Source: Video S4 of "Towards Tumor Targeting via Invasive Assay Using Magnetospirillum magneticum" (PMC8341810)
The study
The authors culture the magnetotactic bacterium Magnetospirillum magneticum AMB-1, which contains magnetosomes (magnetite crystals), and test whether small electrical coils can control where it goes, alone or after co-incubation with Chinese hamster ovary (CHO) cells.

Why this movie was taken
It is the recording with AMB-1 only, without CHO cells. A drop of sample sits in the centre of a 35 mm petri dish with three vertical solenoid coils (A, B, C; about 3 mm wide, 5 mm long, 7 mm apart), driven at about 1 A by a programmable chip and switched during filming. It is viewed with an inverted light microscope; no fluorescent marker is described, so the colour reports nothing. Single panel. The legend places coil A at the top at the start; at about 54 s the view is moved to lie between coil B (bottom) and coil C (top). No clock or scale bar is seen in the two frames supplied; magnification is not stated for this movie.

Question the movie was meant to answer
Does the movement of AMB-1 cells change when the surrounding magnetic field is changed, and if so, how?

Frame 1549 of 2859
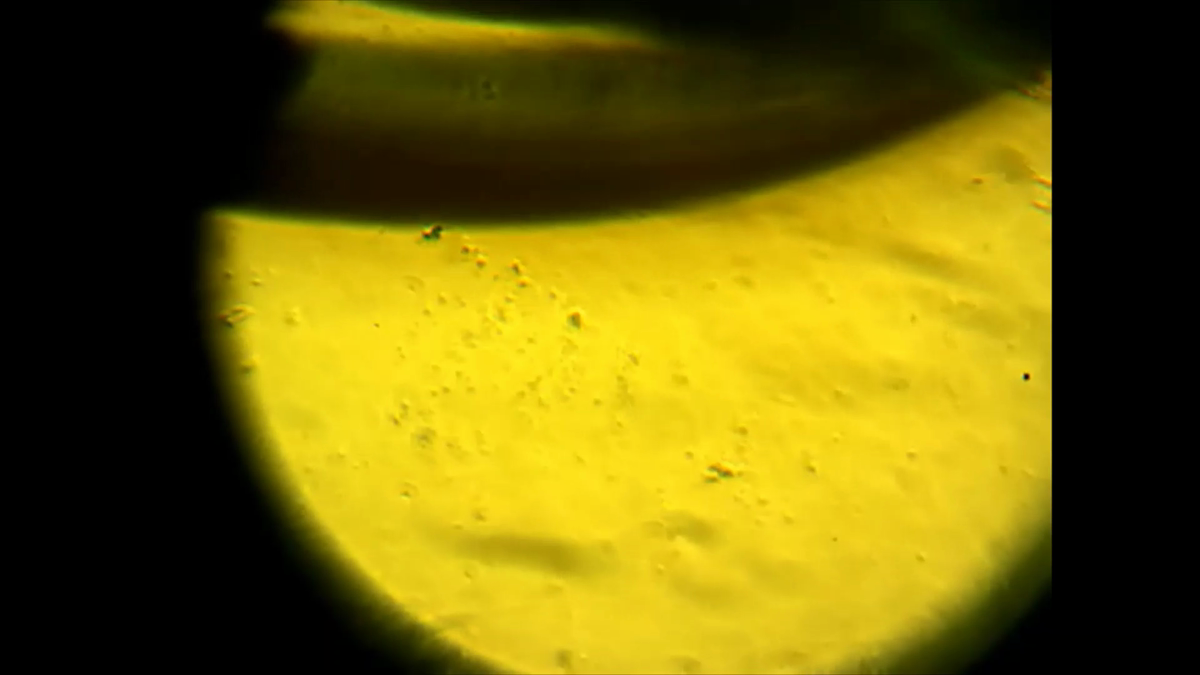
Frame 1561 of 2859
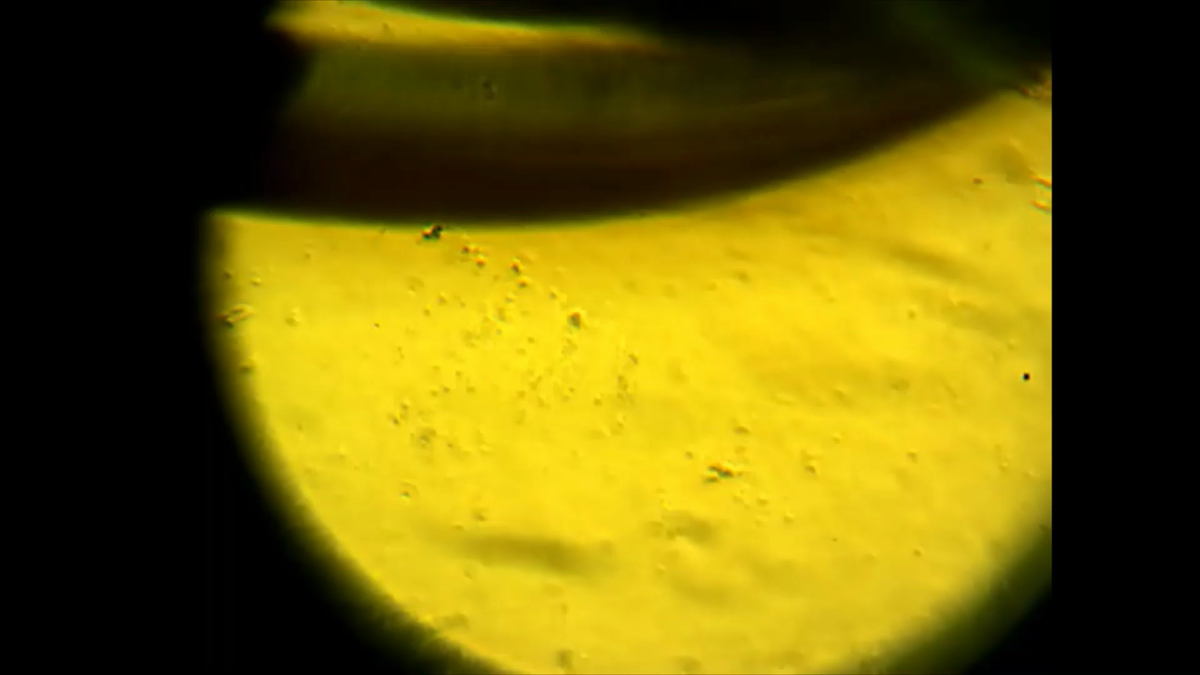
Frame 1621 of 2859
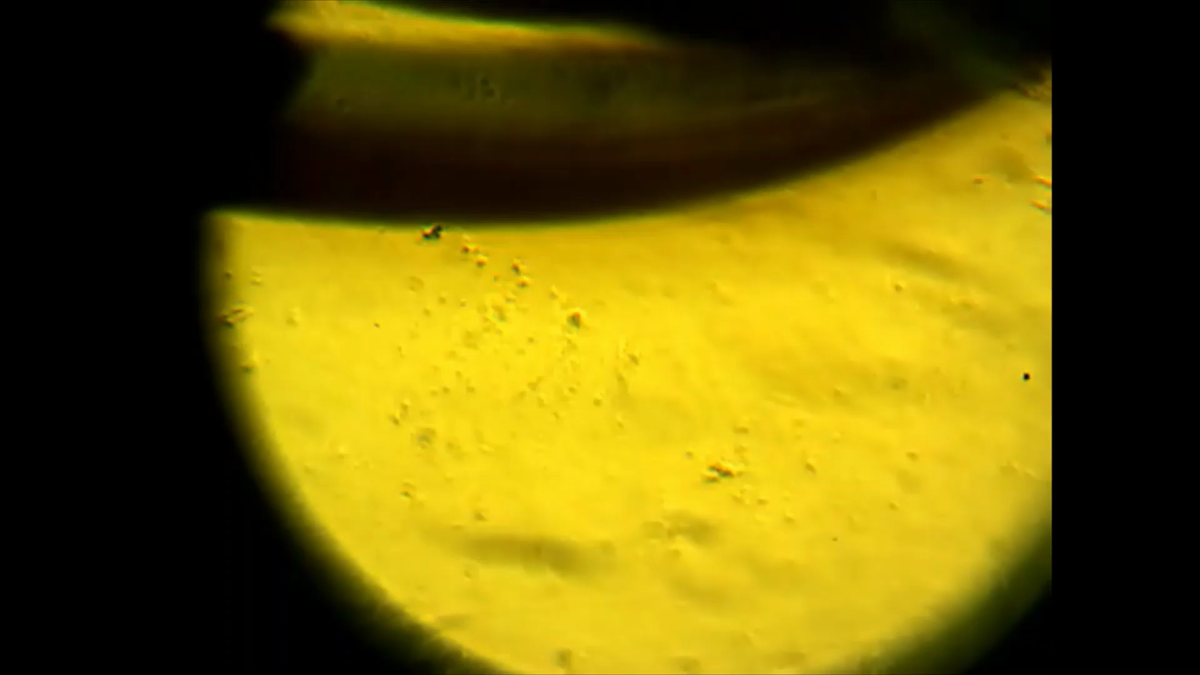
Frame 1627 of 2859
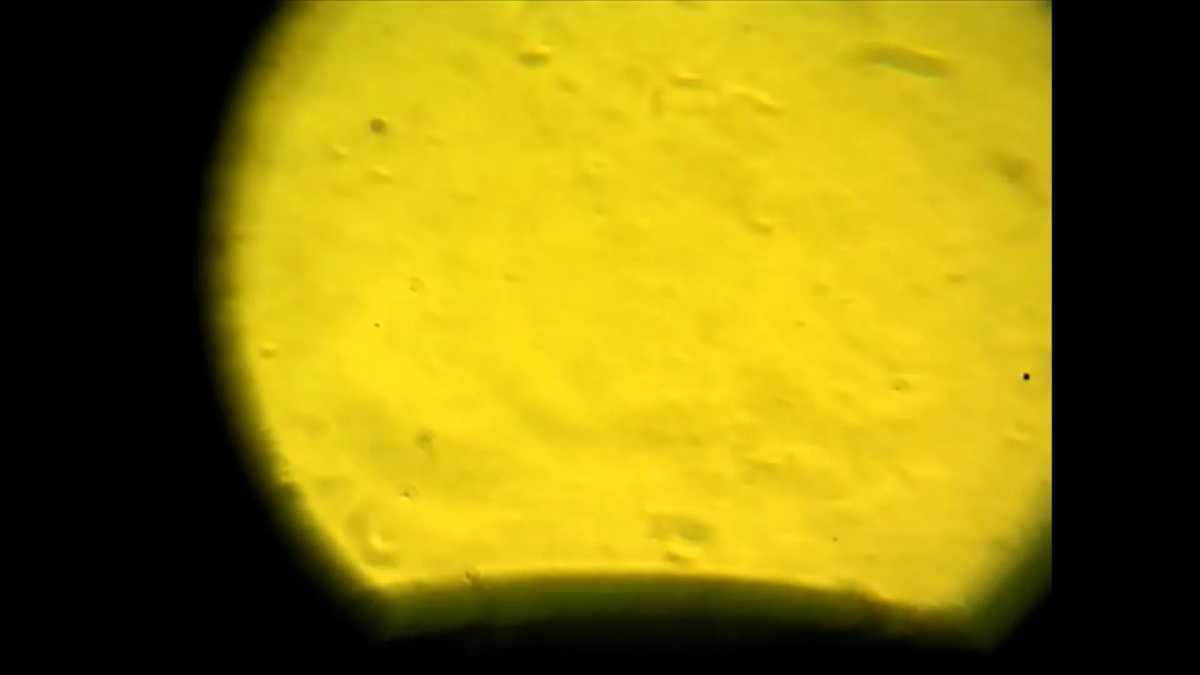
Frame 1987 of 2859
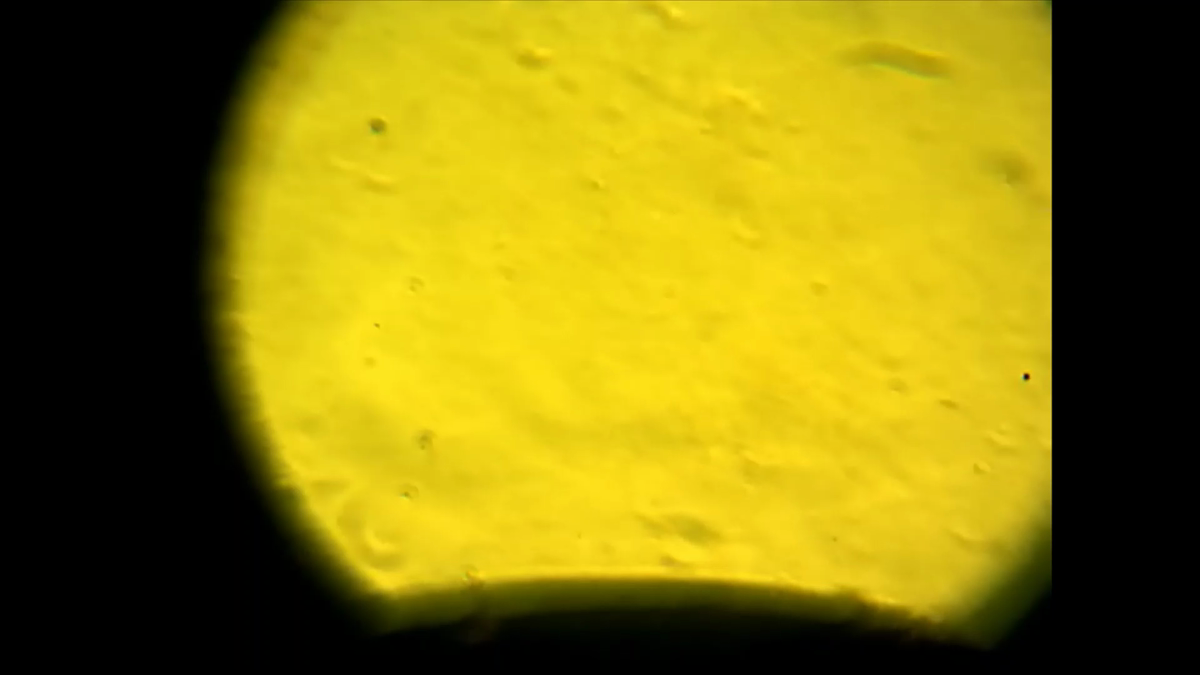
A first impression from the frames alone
Particles converge on a point in open fluid, with motion away from coil B close to its face while it is on. By tracking, particles in the half far from coil B approach it, most trackable ones near its face recede from it, and those on the flanks move inward (one flank at about 30 µm/s, the other at about a third of that). Simple attraction to coil B does not predict recession beside its face. In-plane convergence without visible build-up implies that material leaves through depth, as in a rising or sinking convection plume beside a warm coil. Bioconvection, or cells following field lines that bend vertically, are less likely alternatives. The unequal flank speeds may mean the particles lie at different depths.

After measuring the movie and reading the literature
Drifting specks converge in front of coil B
In one movie of magnetotactic bacteria, 62 of 66 tracked specks drift in toward a spot just in front of coil B, those near its face moving away from it, and they already do so before the second coil is said to be switched on, which fits moving liquid better than magnetic pull, though depth and cause were not tested.

What would settle the cause (depth tracking, beads or killed cells, temperature) is not in this paper, and the one proxy available, loss of focus at the centre, was negative (23 tracks). What follows is a firm pattern with an inferred mechanism, from one stretch of one movie.

Between frames 1631 and 2041, specks come in from all sides to a spot inferred to be about 0.3 mm in front of coil B: 62 of 66 tracks head within 60 degrees of it. In-plane divergence is -0.160 per second (CI -0.178 to -0.147), on both axes, with almost no rotation; 0 of 500 shuffles matched it. The tracker returned -0.161 for an injected -0.16 and zero for injected uniform drift. Near coil B's face 22 of 23 tracks recede from the coil, only three of them in the B-only interval; on the far side 21 of 21 approach. The first reader's observation is confirmed.

The legend has cells moving down to B from 54 s and to the centre from 59 s, when C joins. Yet 19 of 19 tracks already converge in the nominal B-only interval, and population divergence does not measurably change afterwards. Of only three tracks spanning the switch, two kept course and one turned sharply away from B, so an effect on individuals is not excluded. The pattern fades gradually from about 68 s, before coil B is said to go off. If the legend's times hold, joining C did not start the gathering. The coils are 7 mm apart, so the spot is not their midpoint (inference).

The best reading is liquid flow carrying specks, many apparently larger than single cells; continuity then requires a vertical exit. Its cause is untested. A warm coil is possible, but coil A, nominally on for 54 s, gives near-parallel drift to its face with divergence indistinguishable from zero in five of five windows. Contrast near the spot does rise after 2041, which complicates the no-build-up argument for the late phase. Unequal flank speeds are partly explained by unequal distance.

Video 3 shows no comparable convergence, but that test is weak. Videos 1 and 2 have no coils.

AMB-1 convection in a uniform field and inflow to a heated spot with vertical return are published. This is probably ordinary flow. Its use is as a caution: in this stretch, drift should not be read as magnetotaxis without bead or killed-cell controls.

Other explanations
1. Attraction or magnetotaxis to coil B alone: about 5%. Predicts motion to B at its face; 22 of 23 near-face tracks recede.
2. Balance between B and C (the legend's reading): about 10%. 19 of 19 tracks already converge in the nominal B-only interval. Attraction to two coils should also diverge along the line joining them (inference); measured dvy/dy is -0.09/s. It survives if C was already on. One of three tracks spanning the switch did turn.
3. Swimmers following field lines that bend vertically: about 10%. In-plane convergence along a curved field is possible; no field map or single-cell tracks exist to exclude it. Object size and speed rising with distance count against it.
4. Bioconvection or bacterial magneto-convection: about 8%. AMB-1 can do this (PMC7419309), after accumulating at a wall; no dense plume is seen here.
5. Image artefact (drift, zoom, focus) or tracker bias: under 2%. Shifts are at most about 3 px, tracks cover tens to hundreds of px, and the tracker reads 0.000 for injected uniform drift.

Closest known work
PMC7419309 (passages opened), nearest: AMB-1 in a uniform field perpendicular to a wall forms plumes and convection cells. Same: strain, convection in a magnetic field. Different: Helmholtz field, sealed capillary, cell-generated plumes from a wall layer; here one convergence spot beside a local coil, large specks, no visible plume, cause unknown.
PMC7644619 (passages opened): beads drift toward a laser-heated spot; some at other heights turn upward, move away and return. Same: in-plane convergence with a vertical branch. Different: known heat source at the centre, no magnetic coil, about 1.4 um/s against an inferred 13-37 um/s here.
PMC10525280 (search opening only): microfluidic coil system for single-cell magnetotaxis.
PMC8341810 (source; passages opened).
Left as new: only the measurement that, in this movie, the gathering precedes the nominal coil C switch and includes recession from the active coil.

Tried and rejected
Focus loss at the centre as evidence of vertical exit: not found overall. Lasting accumulation: not found to 2041; contrast rises in 2041-2161. Unequal flank speed as proof of different depths: partly explained by distance, rest untested.
Video 3 velocimetry: divergence -0.006 to +0.003/s. Its control shows strong attenuation: about -0.025/s on the main movie where tracking gives -0.16, and an injected -0.14/s shifted Video 3 by only about -0.02. A weak negative. The first control run returned nothing.
After 2161 tracks are few until 2500, so 'no convergence with C only' is weak for that interval: 7 and 8 tracks.
Track-by-track response at 1770: only 3 tracks, 2 unchanged and 1 turned: not decisive.
Left flank: 9 tracks, 7 inward.

